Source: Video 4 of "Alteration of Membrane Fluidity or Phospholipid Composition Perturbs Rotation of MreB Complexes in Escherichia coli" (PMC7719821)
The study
The authors film fluorescently tagged proteins of the Rod complex, the peptidoglycan-synthesising machinery that includes MreB and RodZ, in living Escherichia coli. They test whether the lipid make-up and physical state of the membrane matter for its position and motion.

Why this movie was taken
It belongs to a set comparing wild-type cells with ΔaPLs cells, which cannot make the anionic phospholipids phosphatidylglycerol and cardiolipin. The strains carry MreB-mCherry and sfGFP-RodZ. This file shows one green channel, most likely sfGFP-RodZ (green marks where RodZ is) in a ΔaPLs cell (strain RU1185) on an M9 agarose pad. The file has no descriptive caption, so the genotype and marker are inferred from file order and colour. Single panel; the clock reads minutes:seconds, 00:00 to 02:00, with images every 10 s. A scale bar is drawn; its length is not stated for the movie (1 µm in the matching figure).

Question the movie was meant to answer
How is the green signal distributed in the cell, and does it change position over two minutes, and if so how?

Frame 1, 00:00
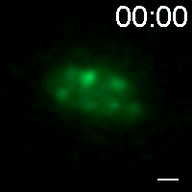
The Rod complex builds side-wall peptidoglycan in this *E. coli* cell, and the signal here most likely reports one member, RodZ. RodZ crosses the inner membrane once; its cytoplasmic domain binds MreB filaments, which lie on the membrane's inner face, and it links them to the synthesis machinery (MreC, MreD, RodA and PBP2). In wild-type cells, other work shows that these complexes travel roughly around the cell's short axis, driven by wall synthesis itself, and that MreB is largely kept away from the poles, where anionic lipids have been proposed to exclude it. If this is a ΔaPLs cell, as inferred, the movie asks whether RodZ still clusters, avoids the poles and moves without phosphatidylglycerol and cardiolipin.

At the start RodZ is already unevenly distributed: about six clusters of unequal strength lie mostly along the two long sides, the strongest on one flank, with weaker signal between them. That fits patches of assembled complex plus dispersed RodZ, though out-of-focus clusters would add to the haze. One cluster sits near one end of the cell and a faint one near the other, so polar exclusion may be incomplete, but no cell outline is available to confirm it. Motion cannot be judged yet.

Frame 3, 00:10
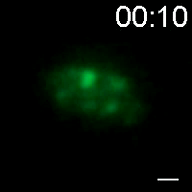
RodZ keeps its overall layout over these 10 s, while individual clusters change in strength and shape, so the assemblies are persistent but not static. The strongest cluster stays on its flank but now stretches inward, across the cell's width. That is the direction expected if a complex is carried around the circumference by wall synthesis, but a neighbouring patch coming into focus could look the same. On the opposite flank, one cluster grows stronger and its centre shifts slightly, by roughly 0.1–0.2 µm if the bar is 1 µm. Such a step is compatible with the tens of nanometres per second or less reported for wild-type Rod complexes, but one interval cannot separate directed travel from diffusion or exchange.

The clusters near both cell ends weaken, one almost to background. Bleaching may contribute, but it cannot explain the simultaneous gain on the flank; RodZ has probably redistributed, or clusters have left focus.

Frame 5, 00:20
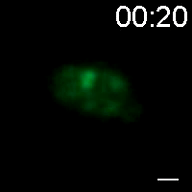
RodZ stays clustered at most of the same sites, and the main assembly makes no clear progress around the cell. The strongest cluster keeps its place on its flank and its elongation across the cell's width, but its centre barely moves. At the speeds reported for wild-type Rod complexes (10–40 nm/s, PMC7089770), 10 s could carry it about 0.1 µm or more, so this argues against steady circumferential travel of the whole patch. It does not exclude opposing movements of several unresolved complexes within it.

Displayed signal across the cell falls by about two-fifths in these 10 s, against about a quarter in the previous 10 s. Bleaching alone should not speed up like this, so a small focus or illumination change probably contributes, and faint signal dropping below the displayed black level makes the hazy margin seem to draw in. The losses are uneven: the opposite-flank cluster that had strengthened fades and spreads, while its neighbour nearly holds its level. The patch near one cell end blurs into haze. RodZ may be dispersing or exchanging there, or these clusters may be leaving focus. Because the earlier flank gain has reversed, it now looks like a fluctuation and is weak evidence for lasting redistribution.

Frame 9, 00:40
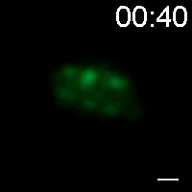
RodZ now resolves again into about six clusters, three along each flank, at nearly the sites seen at the start. Overall signal recovers partly at 00:30, which bleaching cannot do, so a return of focus or illumination probably accounts for much of the change. The patch near the broader end that had blurred into haze returns at 00:30 with a partner on the opposite flank, and the pair persists. By 00:40 the returned patch has spread and dimmed again, while its partner holds its level and stands out more sharply.

A uniform focus or illumination change does not easily explain such differences between clusters. The cluster beyond the main one on its flank strengthens over both intervals relative to its surroundings, while the main assembly keeps its inward extension at 00:30 and loses it by 00:40, retracting toward the flank, probably through exchange of RodZ or movement of unresolved complexes. This retraction weakens the idea of sustained inward travel. However, circumferential motion at the flanks runs largely in depth, so it would appear as brightening or fading in place. The stable sites suggest persistent assemblies but do not show that the complexes within them are immobile.

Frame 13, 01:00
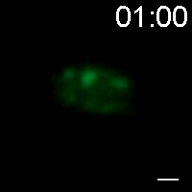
RodZ keeps its main assemblies anchored at the same sites through the first minute, with small rearrangements inside or around them. At 00:50 the partner cluster near the broader end, on the main flank, brightens by about a third above its surroundings while overall signal falls slightly, so RodZ gathers there or complexes come into focus; by 01:00 the gain is lost. The strongest cluster tilts slightly at 00:50 but has hardly moved by 01:00, so it still shows no net travel around the cell. The next cluster on that flank, toward the narrower end, stretches along the cell's length and its centre shifts about 0.15 µm toward that end (if the bar is 1 µm). Motion lengthwise is not what circumferential wall synthesis would produce; more probably, unresolved neighbouring complexes exchange brightness. Its strengthening stops after 00:50.

On the opposite flank, the cluster nearest the broader end tightens and moves about 0.3 µm toward midcell over the two intervals, brightening at 00:50 and then fading. It has been seen near this inner position before, at 00:30, so alternation between two neighbouring complexes is more likely than travel. The middle cluster dims only about as much as the whole cell. Signal falls generally, including at the narrower end, so bleaching probably contributes and these faint losses cannot be read as disassembly.

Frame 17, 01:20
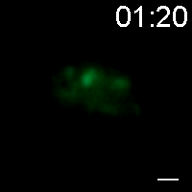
RodZ still holds its strongest assembly at the same flank site, but the signal inside that patch redistributes. The patch lengthens obliquely across the cell at 01:10, and by 01:20 its brightest part lies nearer the cell interior, about 0.1 µm from before (if the bar is 1 µm), with a weaker tail left at the flank. Circumferential movement of one complex within an unresolved group could do this, but so could unequal brightening of neighbours. The earlier inward extension retracted, so this is not yet evidence of sustained travel.

On the opposite flank, the cluster nearest the broader end sharpens at 01:10 and then spreads into haze, so its fading at 01:00 was not a lasting loss. By 01:20 its partner on the main flank and the middle cluster of the opposite flank have also lost contrast, the middle one by about half, while the cluster beyond the main one, toward the narrower end, holds up. Focus fluctuation, perhaps with a slight tilt of the cell, is likely, and bleaching adds to the decline. A very faint signal is visible again at the narrower end's tip from 01:10, after dropping out at 01:00. It lies close to the displayed black level, so its coming and going cannot establish that RodZ relocates to the pole.

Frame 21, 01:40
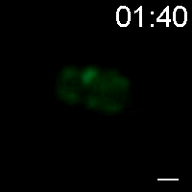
RodZ keeps its strongest assembly at the original flank site, and the inward shift seen at 01:20 does not continue. By 01:30 signal within the patch evens out along its oblique length, and by 01:40 its centre lies about 0.1 µm back toward the flank (if the bar is 1 µm). This reversal favours fluctuating brightness or back-and-forth movement within a group of unresolved complexes over sustained travel around the cell.

The neighbouring assembly toward the narrower end loses its compact peak and becomes a broad haze, a larger relative loss than in the main patch. RodZ may be dispersing there, or complexes may be leaving focus; bleaching adds to the decline. On the opposite flank three faint clusters are again distinguishable, including the middle one that had merged into haze, so that fading was not lasting disassembly. The faint signal at the narrower tip is almost gone and offers no support for stable polar relocation.

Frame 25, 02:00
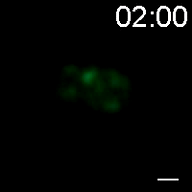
RodZ ends the two minutes still clustered along both flanks, while the smaller assemblies around its persistent main patch keep rearranging. The main patch rounds up at 01:50 and stays within about 0.1 µm of its site (if the bar is 1 µm), so it still shows no sustained circumferential travel. The neighbouring assembly that had spread into haze re-forms as a lengthwise band reaching toward the cell end, then lies more across the cell and about 0.2 µm closer to midcell. This recovery weakens my 01:40 suggestion that RodZ was dispersing there. Unresolved complexes taking turns brightening, or moving through focus, are more likely than one structure rotating.

On the opposite flank, one end cluster sharpens as the middle one fades, so bleaching alone cannot explain the pattern. The pair near the other end fades and then separates again.

Overall, the movie shows persistent but fluctuating RodZ assemblies. Without single-complex tracking or a wild-type comparison here, it cannot establish stalled synthesis or a lipid effect.

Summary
The Rod complex builds side-wall peptidoglycan. RodZ spans the inner membrane and links MreB filaments to the synthesis enzymes, and in wild-type cells other work shows these complexes moving around the cell's short axis. In this single, presumably ΔaPLs cell, RodZ (inferred marker) starts in about six unequal clusters, mostly along both flanks, with weaker signal between them (00:00).

The strongest cluster keeps its flank site throughout. It stretches inward (00:10–00:30), retracts (00:40), brightens on its inner side (01:20), then returns (01:40–02:00), all within about 0.15 µm if the bar is 1 µm, little more than the drift of the whole pattern. Smaller clusters blur, fade and reappear. One shifts lengthwise by 0.15–0.25 µm (00:50–01:30), then back toward midcell (02:00).

Overall signal falls, partly through bleaching, but the dip at 00:20 recovers at 00:30 and so probably reflects focus or illumination. Focus changes and RodZ exchange could explain the uneven, reversible fluctuations. Persistent sites with changing contents describe the two minutes best.

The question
The movie answers much of it. RodZ forms discrete clusters along both flanks, with dimmer signal between them, at 00:00, 01:00 and 02:00. Some signal lies near the cell ends, but without a membrane outline polar localisation is uncertain.

For position, most clusters recur at roughly the same sites, with small shifts that reverse; comparing 00:00, 01:20 and 02:00 shows this for the main cluster. I see no sustained travel of a resolved cluster around or along the cell. The cluster pattern at 02:00 still correlates at about 0.76 with that at 00:00. In the companion RodZ movie of another cell, presumably wild type (Video 2), the same measure falls to about 0.06 and clusters visibly move and rearrange between frames, so this sampling can reveal such motion. That contrast fits reduced mobility here, but it is one cell of each kind with inferred genotypes. Movement within clusters, or in depth at the flanks, could still be missed. Immobility also occurs normally: in wild-type cells over half of bound PBP2 molecules are immobile (PMC7089770). Neither stalled synthesis nor a lipid effect can be concluded from one cell.

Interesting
1. One RodZ cluster remains the strongest throughout (00:00–02:00). In the companion MreB movie of what appears to be the same cell (Video 3), a strong, equally persistent MreB cluster lies within about 0.2 µm of it. A large MreB-bound assembly at a favoured membrane site is therefore more likely than an aggregate of sfGFP-RodZ alone, though a joint aggregate remains possible. Photobleaching it and measuring recovery, with native-level proteins, would separate these.

2. RodZ and MreB do not match everywhere. Another strong, stable MreB cluster, nearer the narrower end, has no distinct RodZ cluster beside it at 00:00, 01:00 or 02:00. Some MreB assemblies may hold little RodZ, or the two channels may sample slightly different focal planes; confidence is moderate. Simultaneous two-colour z-stacks would test it.

3. The outermost RodZ signal at the narrower end is present at 00:00, nearly lost at 01:00, faint at 01:20 and gone by 02:00. MreB signal persists in that region, so the cell still extends there, and the loss of faint RodZ below the displayed black level through bleaching explains much of this. Transient polar RodZ is possible but has low confidence. Unclipped raw images, a membrane dye and wild-type cells would test it.

